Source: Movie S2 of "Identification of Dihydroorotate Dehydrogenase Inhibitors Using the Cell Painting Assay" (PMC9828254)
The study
The authors use morphological profiling to look for compounds that affect de novo pyrimidine biosynthesis, especially the enzyme DHODH, and follow up with growth assays in which cells receive compound or DMSO, with or without uridine, a pyrimidine nucleoside that cells can take up.

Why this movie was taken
It is one of the control conditions of the growth assay. HCT116 cells were given DMSO (solvent) plus 100 µM uridine and imaged in an IncuCyte. Single panel, greyscale, label-free image with no fluorescent marker. The printed clock runs from day 0, 0:00 to day 3, 1:00, roughly one image per hour judging by the distinct frames (the methods state every 2 h). Field 1.70 x 1.27 mm; scale bar 300 µm.

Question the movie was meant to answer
How does the area covered by cells change over time in this condition?

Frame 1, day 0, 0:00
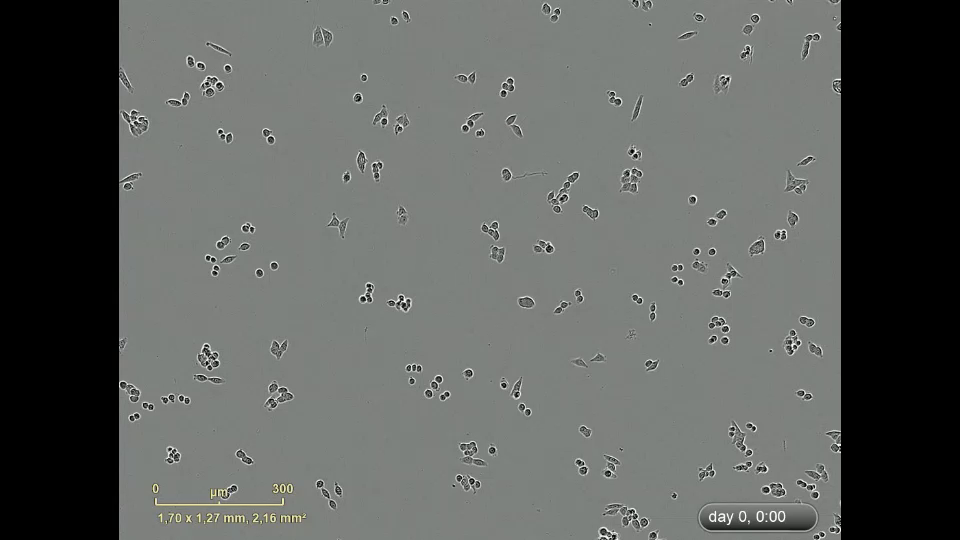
These are HCT116 cells, an adherent human colorectal carcinoma line of epithelial origin that normally spreads on plastic, divides roughly once a day or faster, and builds cohesive islands that merge into a sheet. Every division requires pyrimidine nucleotides for DNA, RNA and the UDP-sugars used in glycosylation. Cells make them de novo, with DHODH in the inner mitochondrial membrane oxidising dihydroorotate to orotate and passing the electrons to ubiquinone. They can also salvage uridine, which uridine-cytidine kinase phosphorylates to UMP. The treatment is uncertain. If this is DMSO plus uridine, both routes are open and pyrimidine supply should not limit growth. If it is a DHODH inhibitor without uridine, cells must live on stored nucleotides and whatever uridine the medium holds, and growth could look normal at first.

At the start, the population is sparse and only partly spread, and cells cover just a few percent of the surface. Many are still compact and round with bright edges, too many to be explained by mitosis alone, so most are probably recently seeded cells still building adhesions. Others have already flattened into spindles or polygons with pointed protrusions, so attachment is under way. The pairs and small clusters could be sister cells, incompletely dissociated clumps or early contacts; a single frame cannot separate these. Wide free space leaves ample room for spreading and proliferation.

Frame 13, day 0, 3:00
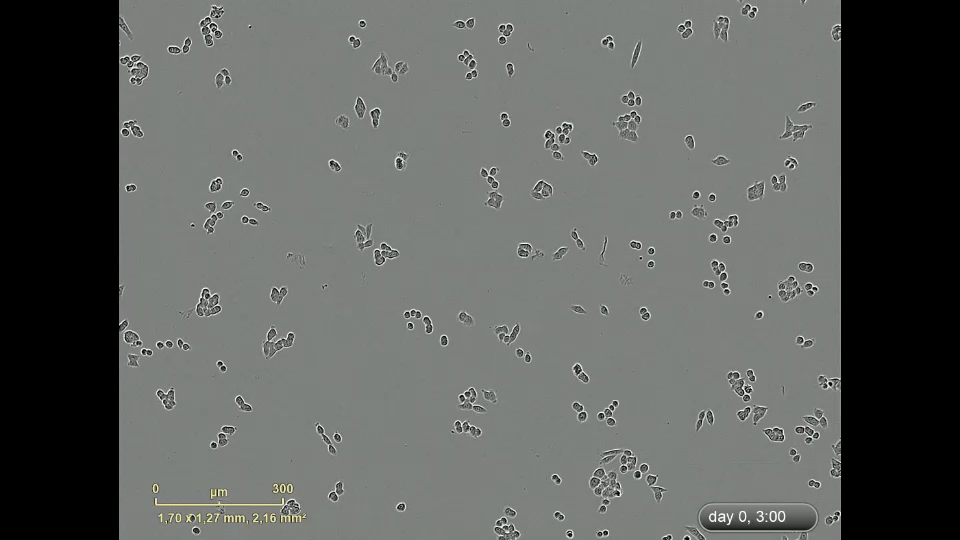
The population is still settling, and islands form through contact while total coverage changes little. Near the centre, a small cluster has pulled together and flattened into a compact island. Close by, another cell group has extended angular edges, probably through actin-driven protrusion and new integrin adhesions. Two neighbouring groups elsewhere have linked up, consistent with E-cadherin junctions forming where HCT116 cells meet. The shift of the whole field comes from the image framing, not migration.

Proliferation has begun: an isolated cell elongated by 2:00 and appears as two touching round cells at 3:00, most simply a division. Its nucleotides may have come from either pathway or from existing pools, so one division does not test the uridine supply.

Spreading is also reversible, since two pointed neighbours retracted into a compact pair. Many cells stay round across all three hours, longer than mitosis usually lasts, which supports incomplete spreading as the main reason for their shape.

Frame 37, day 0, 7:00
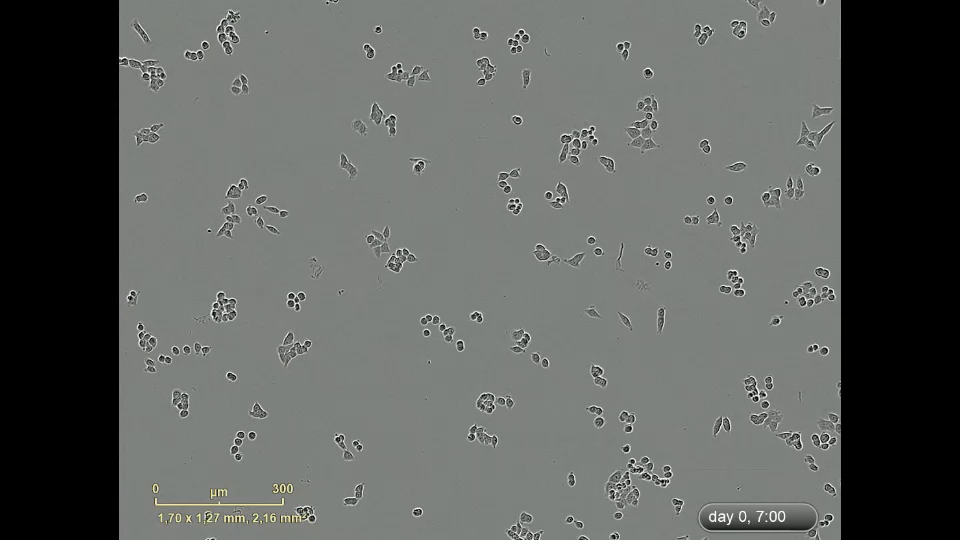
Spreading continues alongside rounding, so cell contours are remodelling faster than the population gains ground, and coverage still looks only slightly changed. The touching pair left of the right-hand islands, probably the daughters of the earlier division, lengthens from 4:00 and by 6:00 lies as a slim two-cell rod. This fits daughters rebuilding adhesions after mitosis, though the hourly images cannot exclude two cells that simply met. A clump above the right-hand islands changes from mostly round cells into a flatter group with pointed edges, probably through actin-driven protrusion.

The opposite happens beside the large lower island: its neighbouring spindles persist to 5:00, but by 6:00 compact round cells occupy that place, and these remain at 7:00. Retraction, mitotic rounding and division could all contribute; more small round cells there make some divisions plausible. Rounding alone does not indicate death, and I see no widespread loss. Nothing yet separates de novo pyrimidine synthesis from uridine salvage.

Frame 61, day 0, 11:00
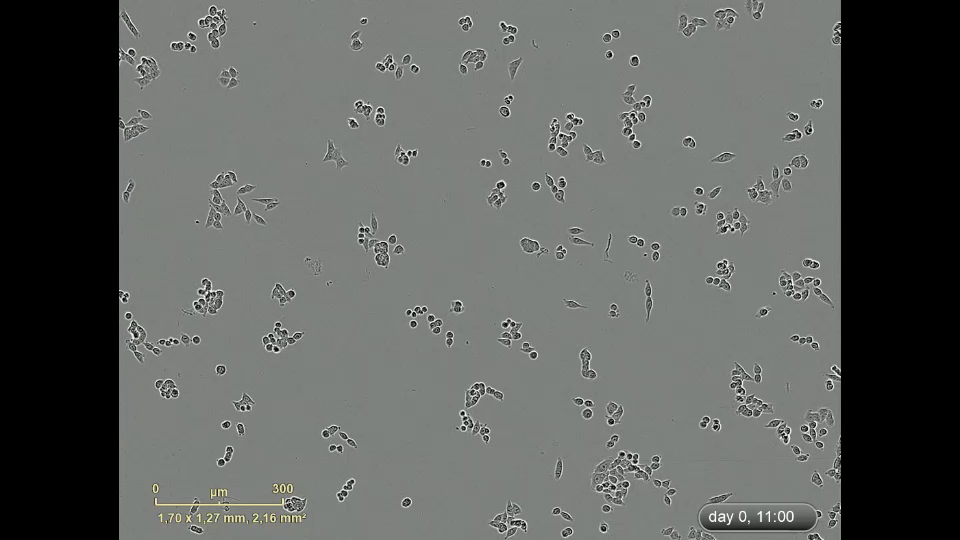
Proliferation is now clearly under way, and it adds cells faster than it adds covered area. Two side-by-side spindle cells left of the right-hand islands keep their shape to 10:00, then appear at 11:00 as four round cells in two touching pairs. Both have evidently divided within about an hour, perhaps as sisters sharing cell-cycle timing. A lone flattened cell near the slim rod likewise becomes two small round cells by 10:00, and a large round cell beside a pair becomes two by 8:00. Mitotic cells dismantle adhesions and stiffen their cortex, so each division temporarily shrinks the footprint; coverage should lag until daughters respread.

The slim rod shows how slow that is: its two cells are still lengthening into tandem spindles. Two right-hand islands also join, probably through new cell–cell junctions.

These cells had probably replicated much of their DNA before imaging began, so the divisions still say little about the pyrimidine source.

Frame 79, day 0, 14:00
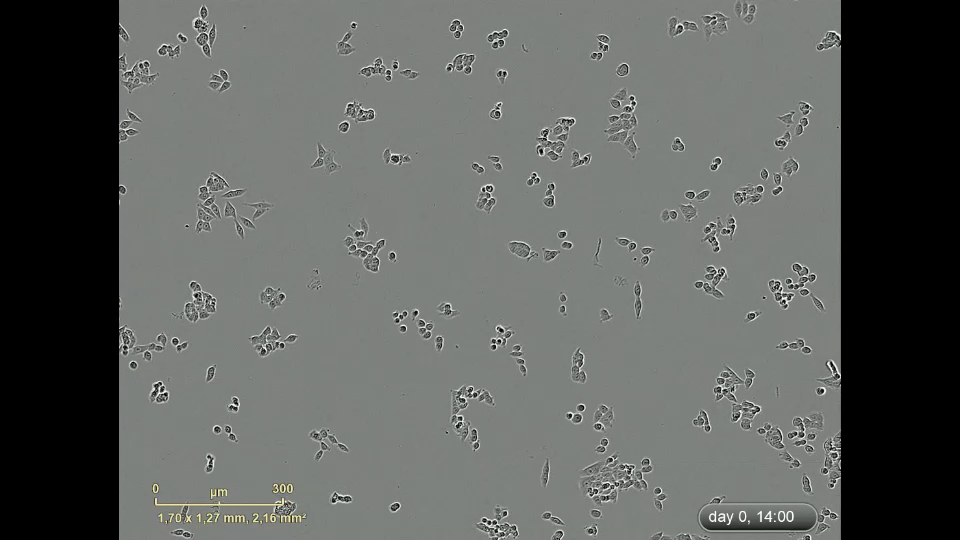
Division and spreading now run side by side, and the flat daughters and islands begin to turn new cells into covered area. The lone spindle below the two-spindle pair shows a full mitosis: it rounds at 12:00, is two touching cells at 13:00, and its daughters have separated slightly by 14:00. Of the two spindles above it, one has become a pair by 12:00 and the other by 13:00. Each cell thus enters mitosis on its own schedule, as expected without synchronisation.

Elsewhere, late spreaders catch up. A lone round cell on the left lengthens between 12:00 and 14:00, and the upper right-centre island flattens into pointed polygons, probably by actin-driven protrusion and new integrin adhesions. This supports slow settling as the cause of many round cells.

Cells dividing now probably replicated some of their DNA during imaging, so nucleotide supply has not blocked them, though its source remains unresolved.

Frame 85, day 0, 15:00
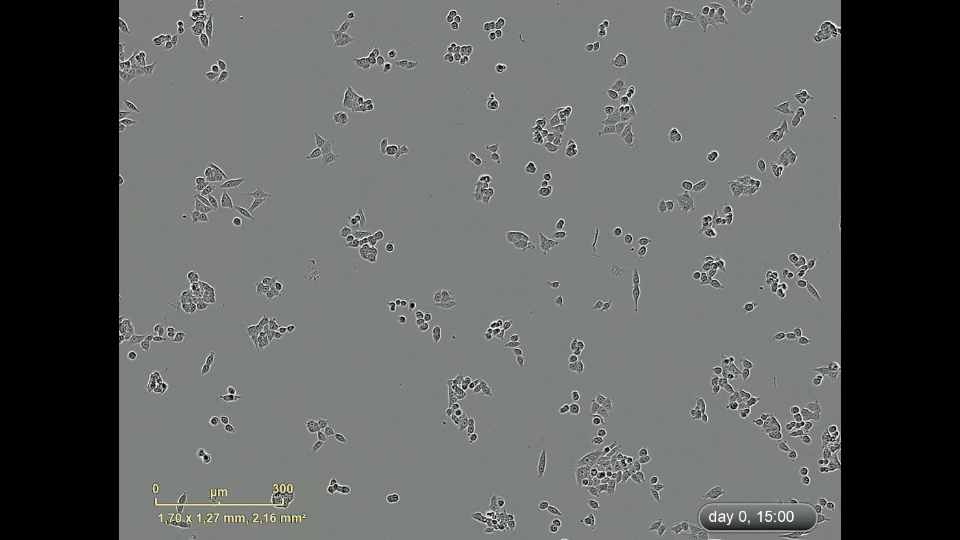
Respreading is now the main process, and its pace varies even between daughters of similar age. The lone spindle's two daughters, newly divided at 13:00, were still mostly round at 14:00 and now have pointed ends. The two pairs above them, formed by 12:00 and 13:00, remain compact dumbbells. Time since mitosis therefore does not alone set spreading; persistent sister contact may delay protrusion, although this is a guess.

Islands also gain ground: the compact upper-left-centre cluster fans into a flat, angular sheet, and the round cells beside a central spindle flatten into a small island, probably through Rac-driven lamellipodia and new integrin adhesions.

Other groups contract, including a central trio whose cells pull into one tight clump, probably by junctional adhesion and actomyosin tension. A spindle below the left island rounds up, possibly to enter mitosis, but no division is visible yet. Net coverage changes little within this hour.

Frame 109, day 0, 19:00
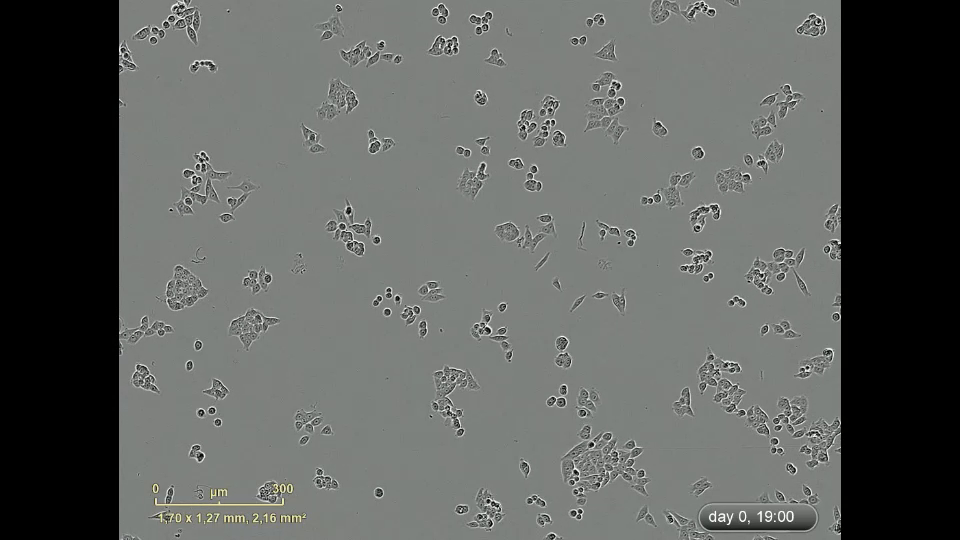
The islands now gain ground mainly by flattening and internal packing. The large lower island still carries round cells at 15:00; by 19:00 it is a broader, flatter sheet of polygons. The left-hand island likewise becomes a smooth-edged cobblestone patch, consistent with new integrin adhesions and maturing E-cadherin junctions. Between the right-hand islands, cells now bridge the gaps, building an almost continuous chain.

Single cells stay motile: the tandem-spindle partners slide from end-to-end to side-by-side, staying in contact, while the two cells to their left separate and elongate. Adhesion between neighbours is therefore still being renegotiated.

Proliferation continues. A lone cell below the right-hand group elongates, then becomes a cluster of about three small round cells by 19:00, suggesting at least one division. With a typical S phase of about 8 h and several hours of G2, cells dividing now probably replicated most of their DNA during imaging, so nucleotide supply appears adequate, although its route remains invisible.

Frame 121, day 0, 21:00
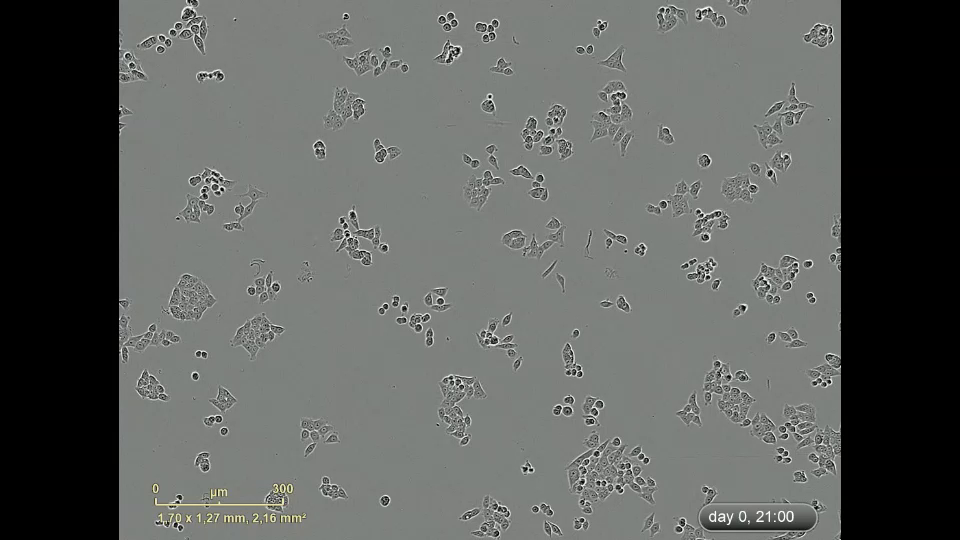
Mitoses keep adding cells, and the associated rounding offsets part of the area that islands gain. The clearest case is the long spindle beside the right-hand island: it is gone by 20:00, a single round cell lies nearby, and two touching cells lie there at 21:00. The cell has evidently retracted, divided and not yet respread. A lone round cell below the left island also becomes two-lobed at 21:00. Its neighbour, two-lobed at 20:00, is a single round body again at 21:00, so a two-lobed outline alone does not prove a completed division.

Below the tandem spindles, two rounded clumps diverge: the upper flattens into a pointed body, probably through new adhesions, while the lower resolves into about four small round cells, consistent with division. A spindle from above moves tens of micrometres toward them, then rounds up; this could precede mitosis, but no division is visible. The side-by-side spindles pull into one compact pair.

A small spindle left of the large lower island becomes about three small round bodies by 21:00. Division or fragmentation could explain this, so I would not call it death.

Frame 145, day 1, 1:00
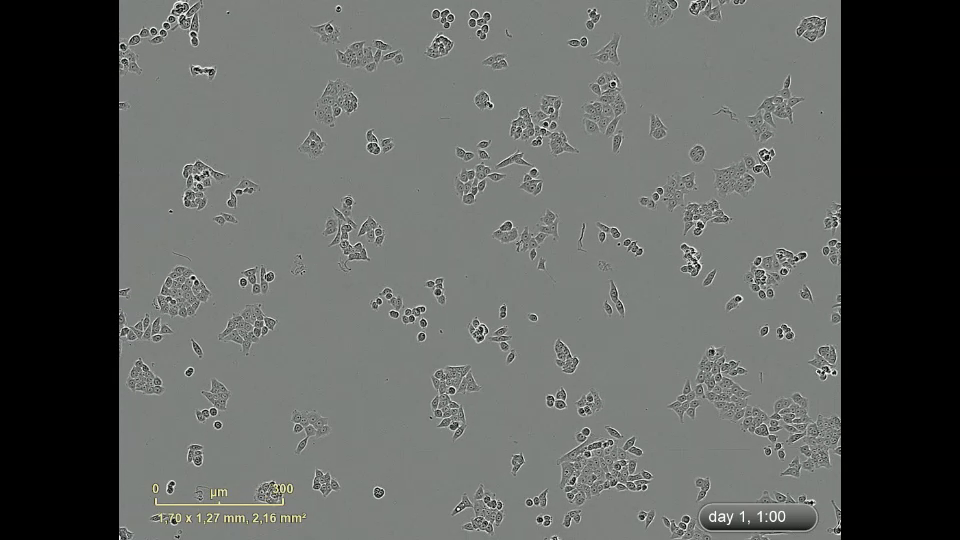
Over these four hours, daughters of earlier divisions respread and join islands, so proliferation begins to convert into covered area. The four small round cells below the tandem spindles merge with the pointed body above them into one compact island by 22:00. A round pair above the left-centre islands flattens into an angular patch by 23:00, and several clumps on the right open into polygons, probably through integrin adhesions and lamellipodia. The right-hand chain becomes more continuous as nearby cells are incorporated.

The three small bodies left of the large lower island now form a pointed, attached cluster, which favours division over fragmentation.

New mitoses continue: three flat cells right of centre begin rounding by 23:00, leaving about four touching round cells at 1:00. Not every furrow need finish: the lone cell below the left island, two-lobed at 21:00, is one round body at 22:00 and one spindle by 0:00. Its furrow may have regressed, unless one daughter lay over the other. One clump above the chain still stays tightly rounded, as if cell–cell adhesion outweighs spreading. At 25 h, divisions continue without an obvious arrest, but supply through salvage, de novo synthesis or stored pools remains indistinguishable here.

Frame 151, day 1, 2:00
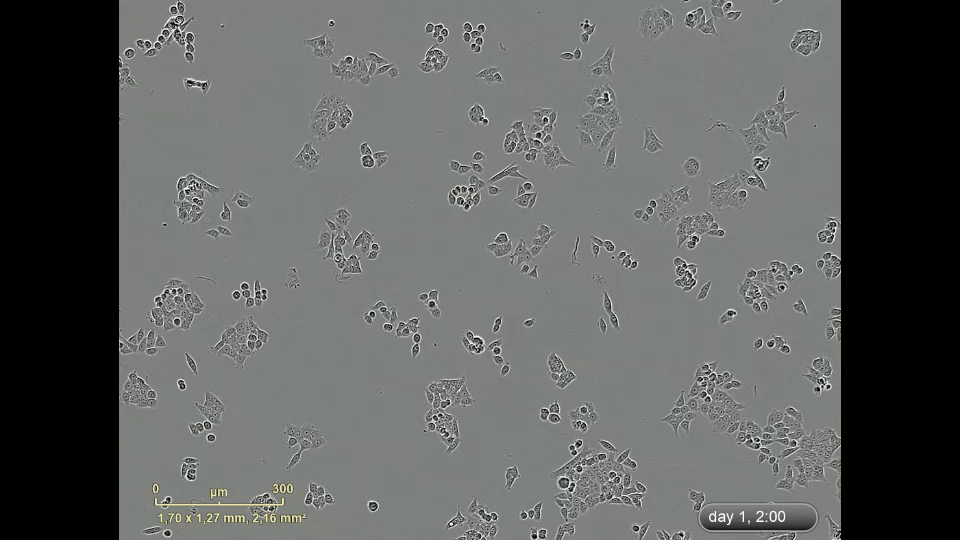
Mitotic rounding reaches cells inside the cohesive islands, so proliferation is not confined to their free edges. The large flat cell at the left margin of the big lower island becomes a large sphere within this hour, most simply a mitotic entry in which it loosens its substrate adhesions and contracts its actomyosin cortex. Its size suggests polyploidy, but that is a guess, and it has not yet divided. Just above that island, the lower of two rounded neighbours is replaced by two small cells, a likely division. In the right-hand chain, several flat cells give way to clusters of small round ones, probably mixing mitoses with new daughters.

Respreading offsets this loss of footprint. The tightly rounded clump above the chain now loosens, with distinct cells and a flatter margin, so strong cell–cell adhesion had delayed its spreading at most, not prevented it. Net coverage changes little this hour, although cell number is evidently still rising.

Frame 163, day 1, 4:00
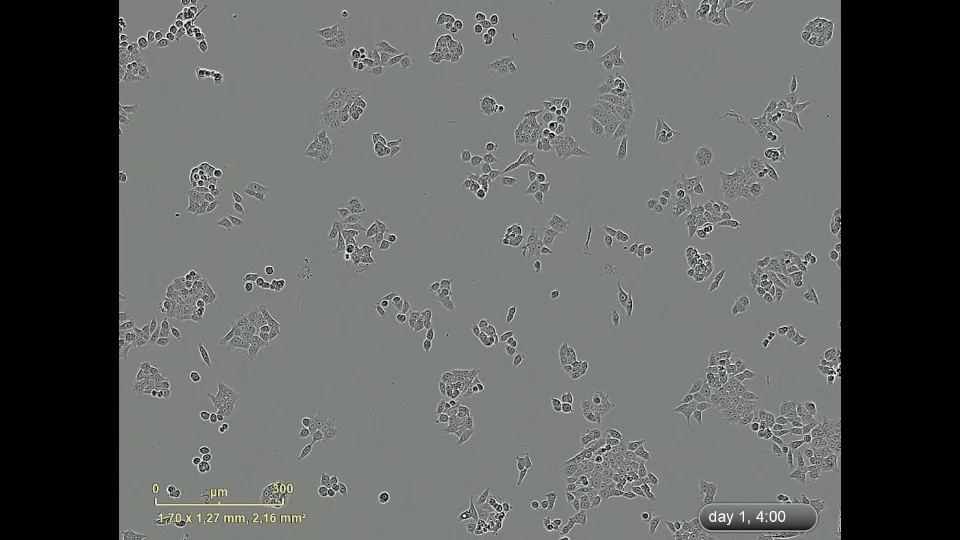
Proliferation continues, and rounding now proves transient in several places, as expected if it mostly reflects mitosis and fresh daughters. The large sphere at the left margin of the big lower island is gone by 4:00, replaced by a flatter margin. It has probably divided or respread, but its daughters cannot be picked out in the crowd, so polyploidy stays a guess.

Clearer divisions occur elsewhere: the lone round cell above the right-hand chain becomes two smaller touching cells between 3:00 and 4:00, and a pointed group right of the upper-centre islands gains two small round cells in the same hour. Nearby, a small spindle rounds by 3:00 and stays round without dividing.

Other groups regain footprint. The upper left-hand island flattens into polygons, probably through renewed integrin adhesion, and a round cell flanked by two spindles gives way to an angular cluster. Two tandem spindles slide alongside each other, so their contacts remain mobile. Coverage rises only slightly.

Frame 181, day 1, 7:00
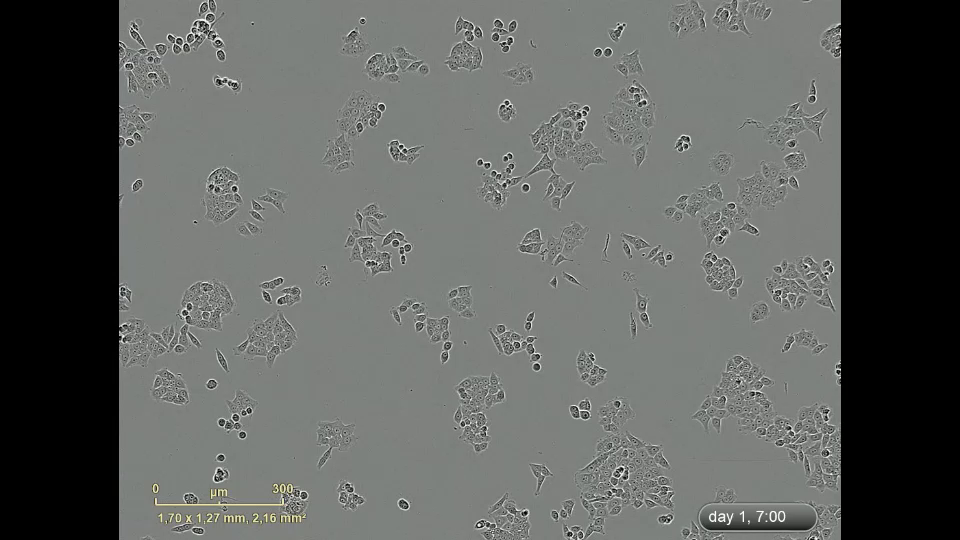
The population completes short cycles of rounding and respreading, so coverage edges upward while cell number probably rises. In the small island between the two upper right-hand patches, clusters of small round cells accumulate at 5:00 and 6:00, consistent with several mitoses close together; by 7:00 most of the island is flat again. Respreading here takes about an hour, far less than in the early daughters, perhaps because matrix and neighbours help rebuild integrin adhesions.

Daughters also feed islands: the two small round cells beside a short chain on the right elongate and rejoin it, and two tandem cells attach to the compact clump nearby. Even without neighbours, a lone round cell near the centre becomes a long spindle by 6:00.

The pointed group right of the upper-centre islands respreads by 5:00, then pulls into a tight, round-celled clump by 6:00. Simultaneous mitosis of every member seems unlikely, so collective actomyosin contraction probably contributes.

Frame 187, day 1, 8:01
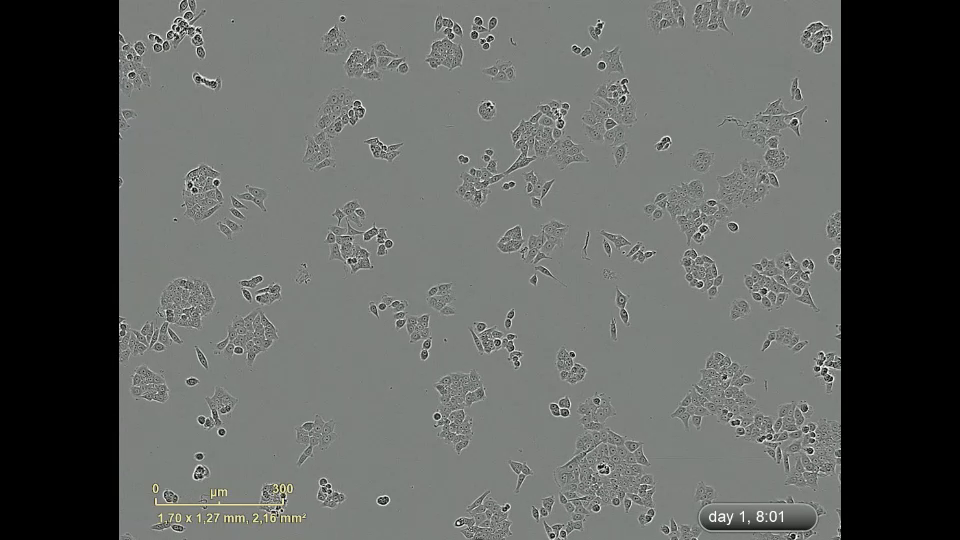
Division and respreading again run in parallel, so the population gains cells while covered area rises only slightly. The lone round cell just outside the centre-left island becomes two small touching cells, a clear division. Meanwhile, many of the small round cells crowding that island's upper edge have flattened into it within the hour, probably as daughters rebuilding integrin adhesions, which matches the fast respreading seen in the last note.

New roundings replace them: a pointed cell at the lower margin of the right-hand chain becomes a sphere, and a flat cell beside the small upper group rounds up. Both are probably entering mitosis, though neither has divided yet.

Contacts also remodel. The broad triangular bridge between the two central islands narrows into a taut bundle of spindles and loses contact with the small group below. A single hour cannot tell a lasting loss of adhesion from a passing contraction. Lower down, a two-lobed cluster closes into one smooth-edged island, consistent with E-cadherin junctions tightening.

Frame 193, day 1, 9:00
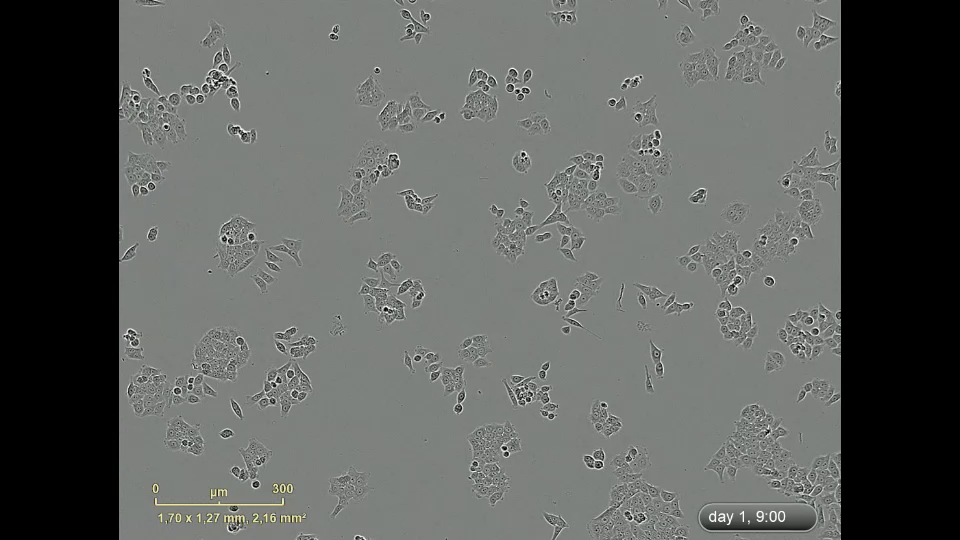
Divisions probably continue beside and inside the islands while coverage barely moves. The lone round cell at the right tip of the upper left-centre island becomes two-lobed, a probable division, though a two-lobed outline has proved reversible elsewhere. The smooth-edged central island, flat an hour ago, now holds a few bright, rounded bodies in its middle, probably a recent or ongoing mitosis within a tightly joined sheet. Two flat cells at the edge of the neighbouring island have also become round, probably on entering mitosis, though neither has visibly divided. The cell that rounded beside the small upper group is still a single sphere.

Contacts remain elastic. The taut spindle bridge broadens into a triangle again and reaches the small group below, so its earlier narrowing was transient: these cells contract and re-extend within an hour. In that small group, a spindle shortens and packs against its neighbours, while a dumbbell pair nearby flattens slightly, probably daughters beginning to rebuild integrin adhesions.

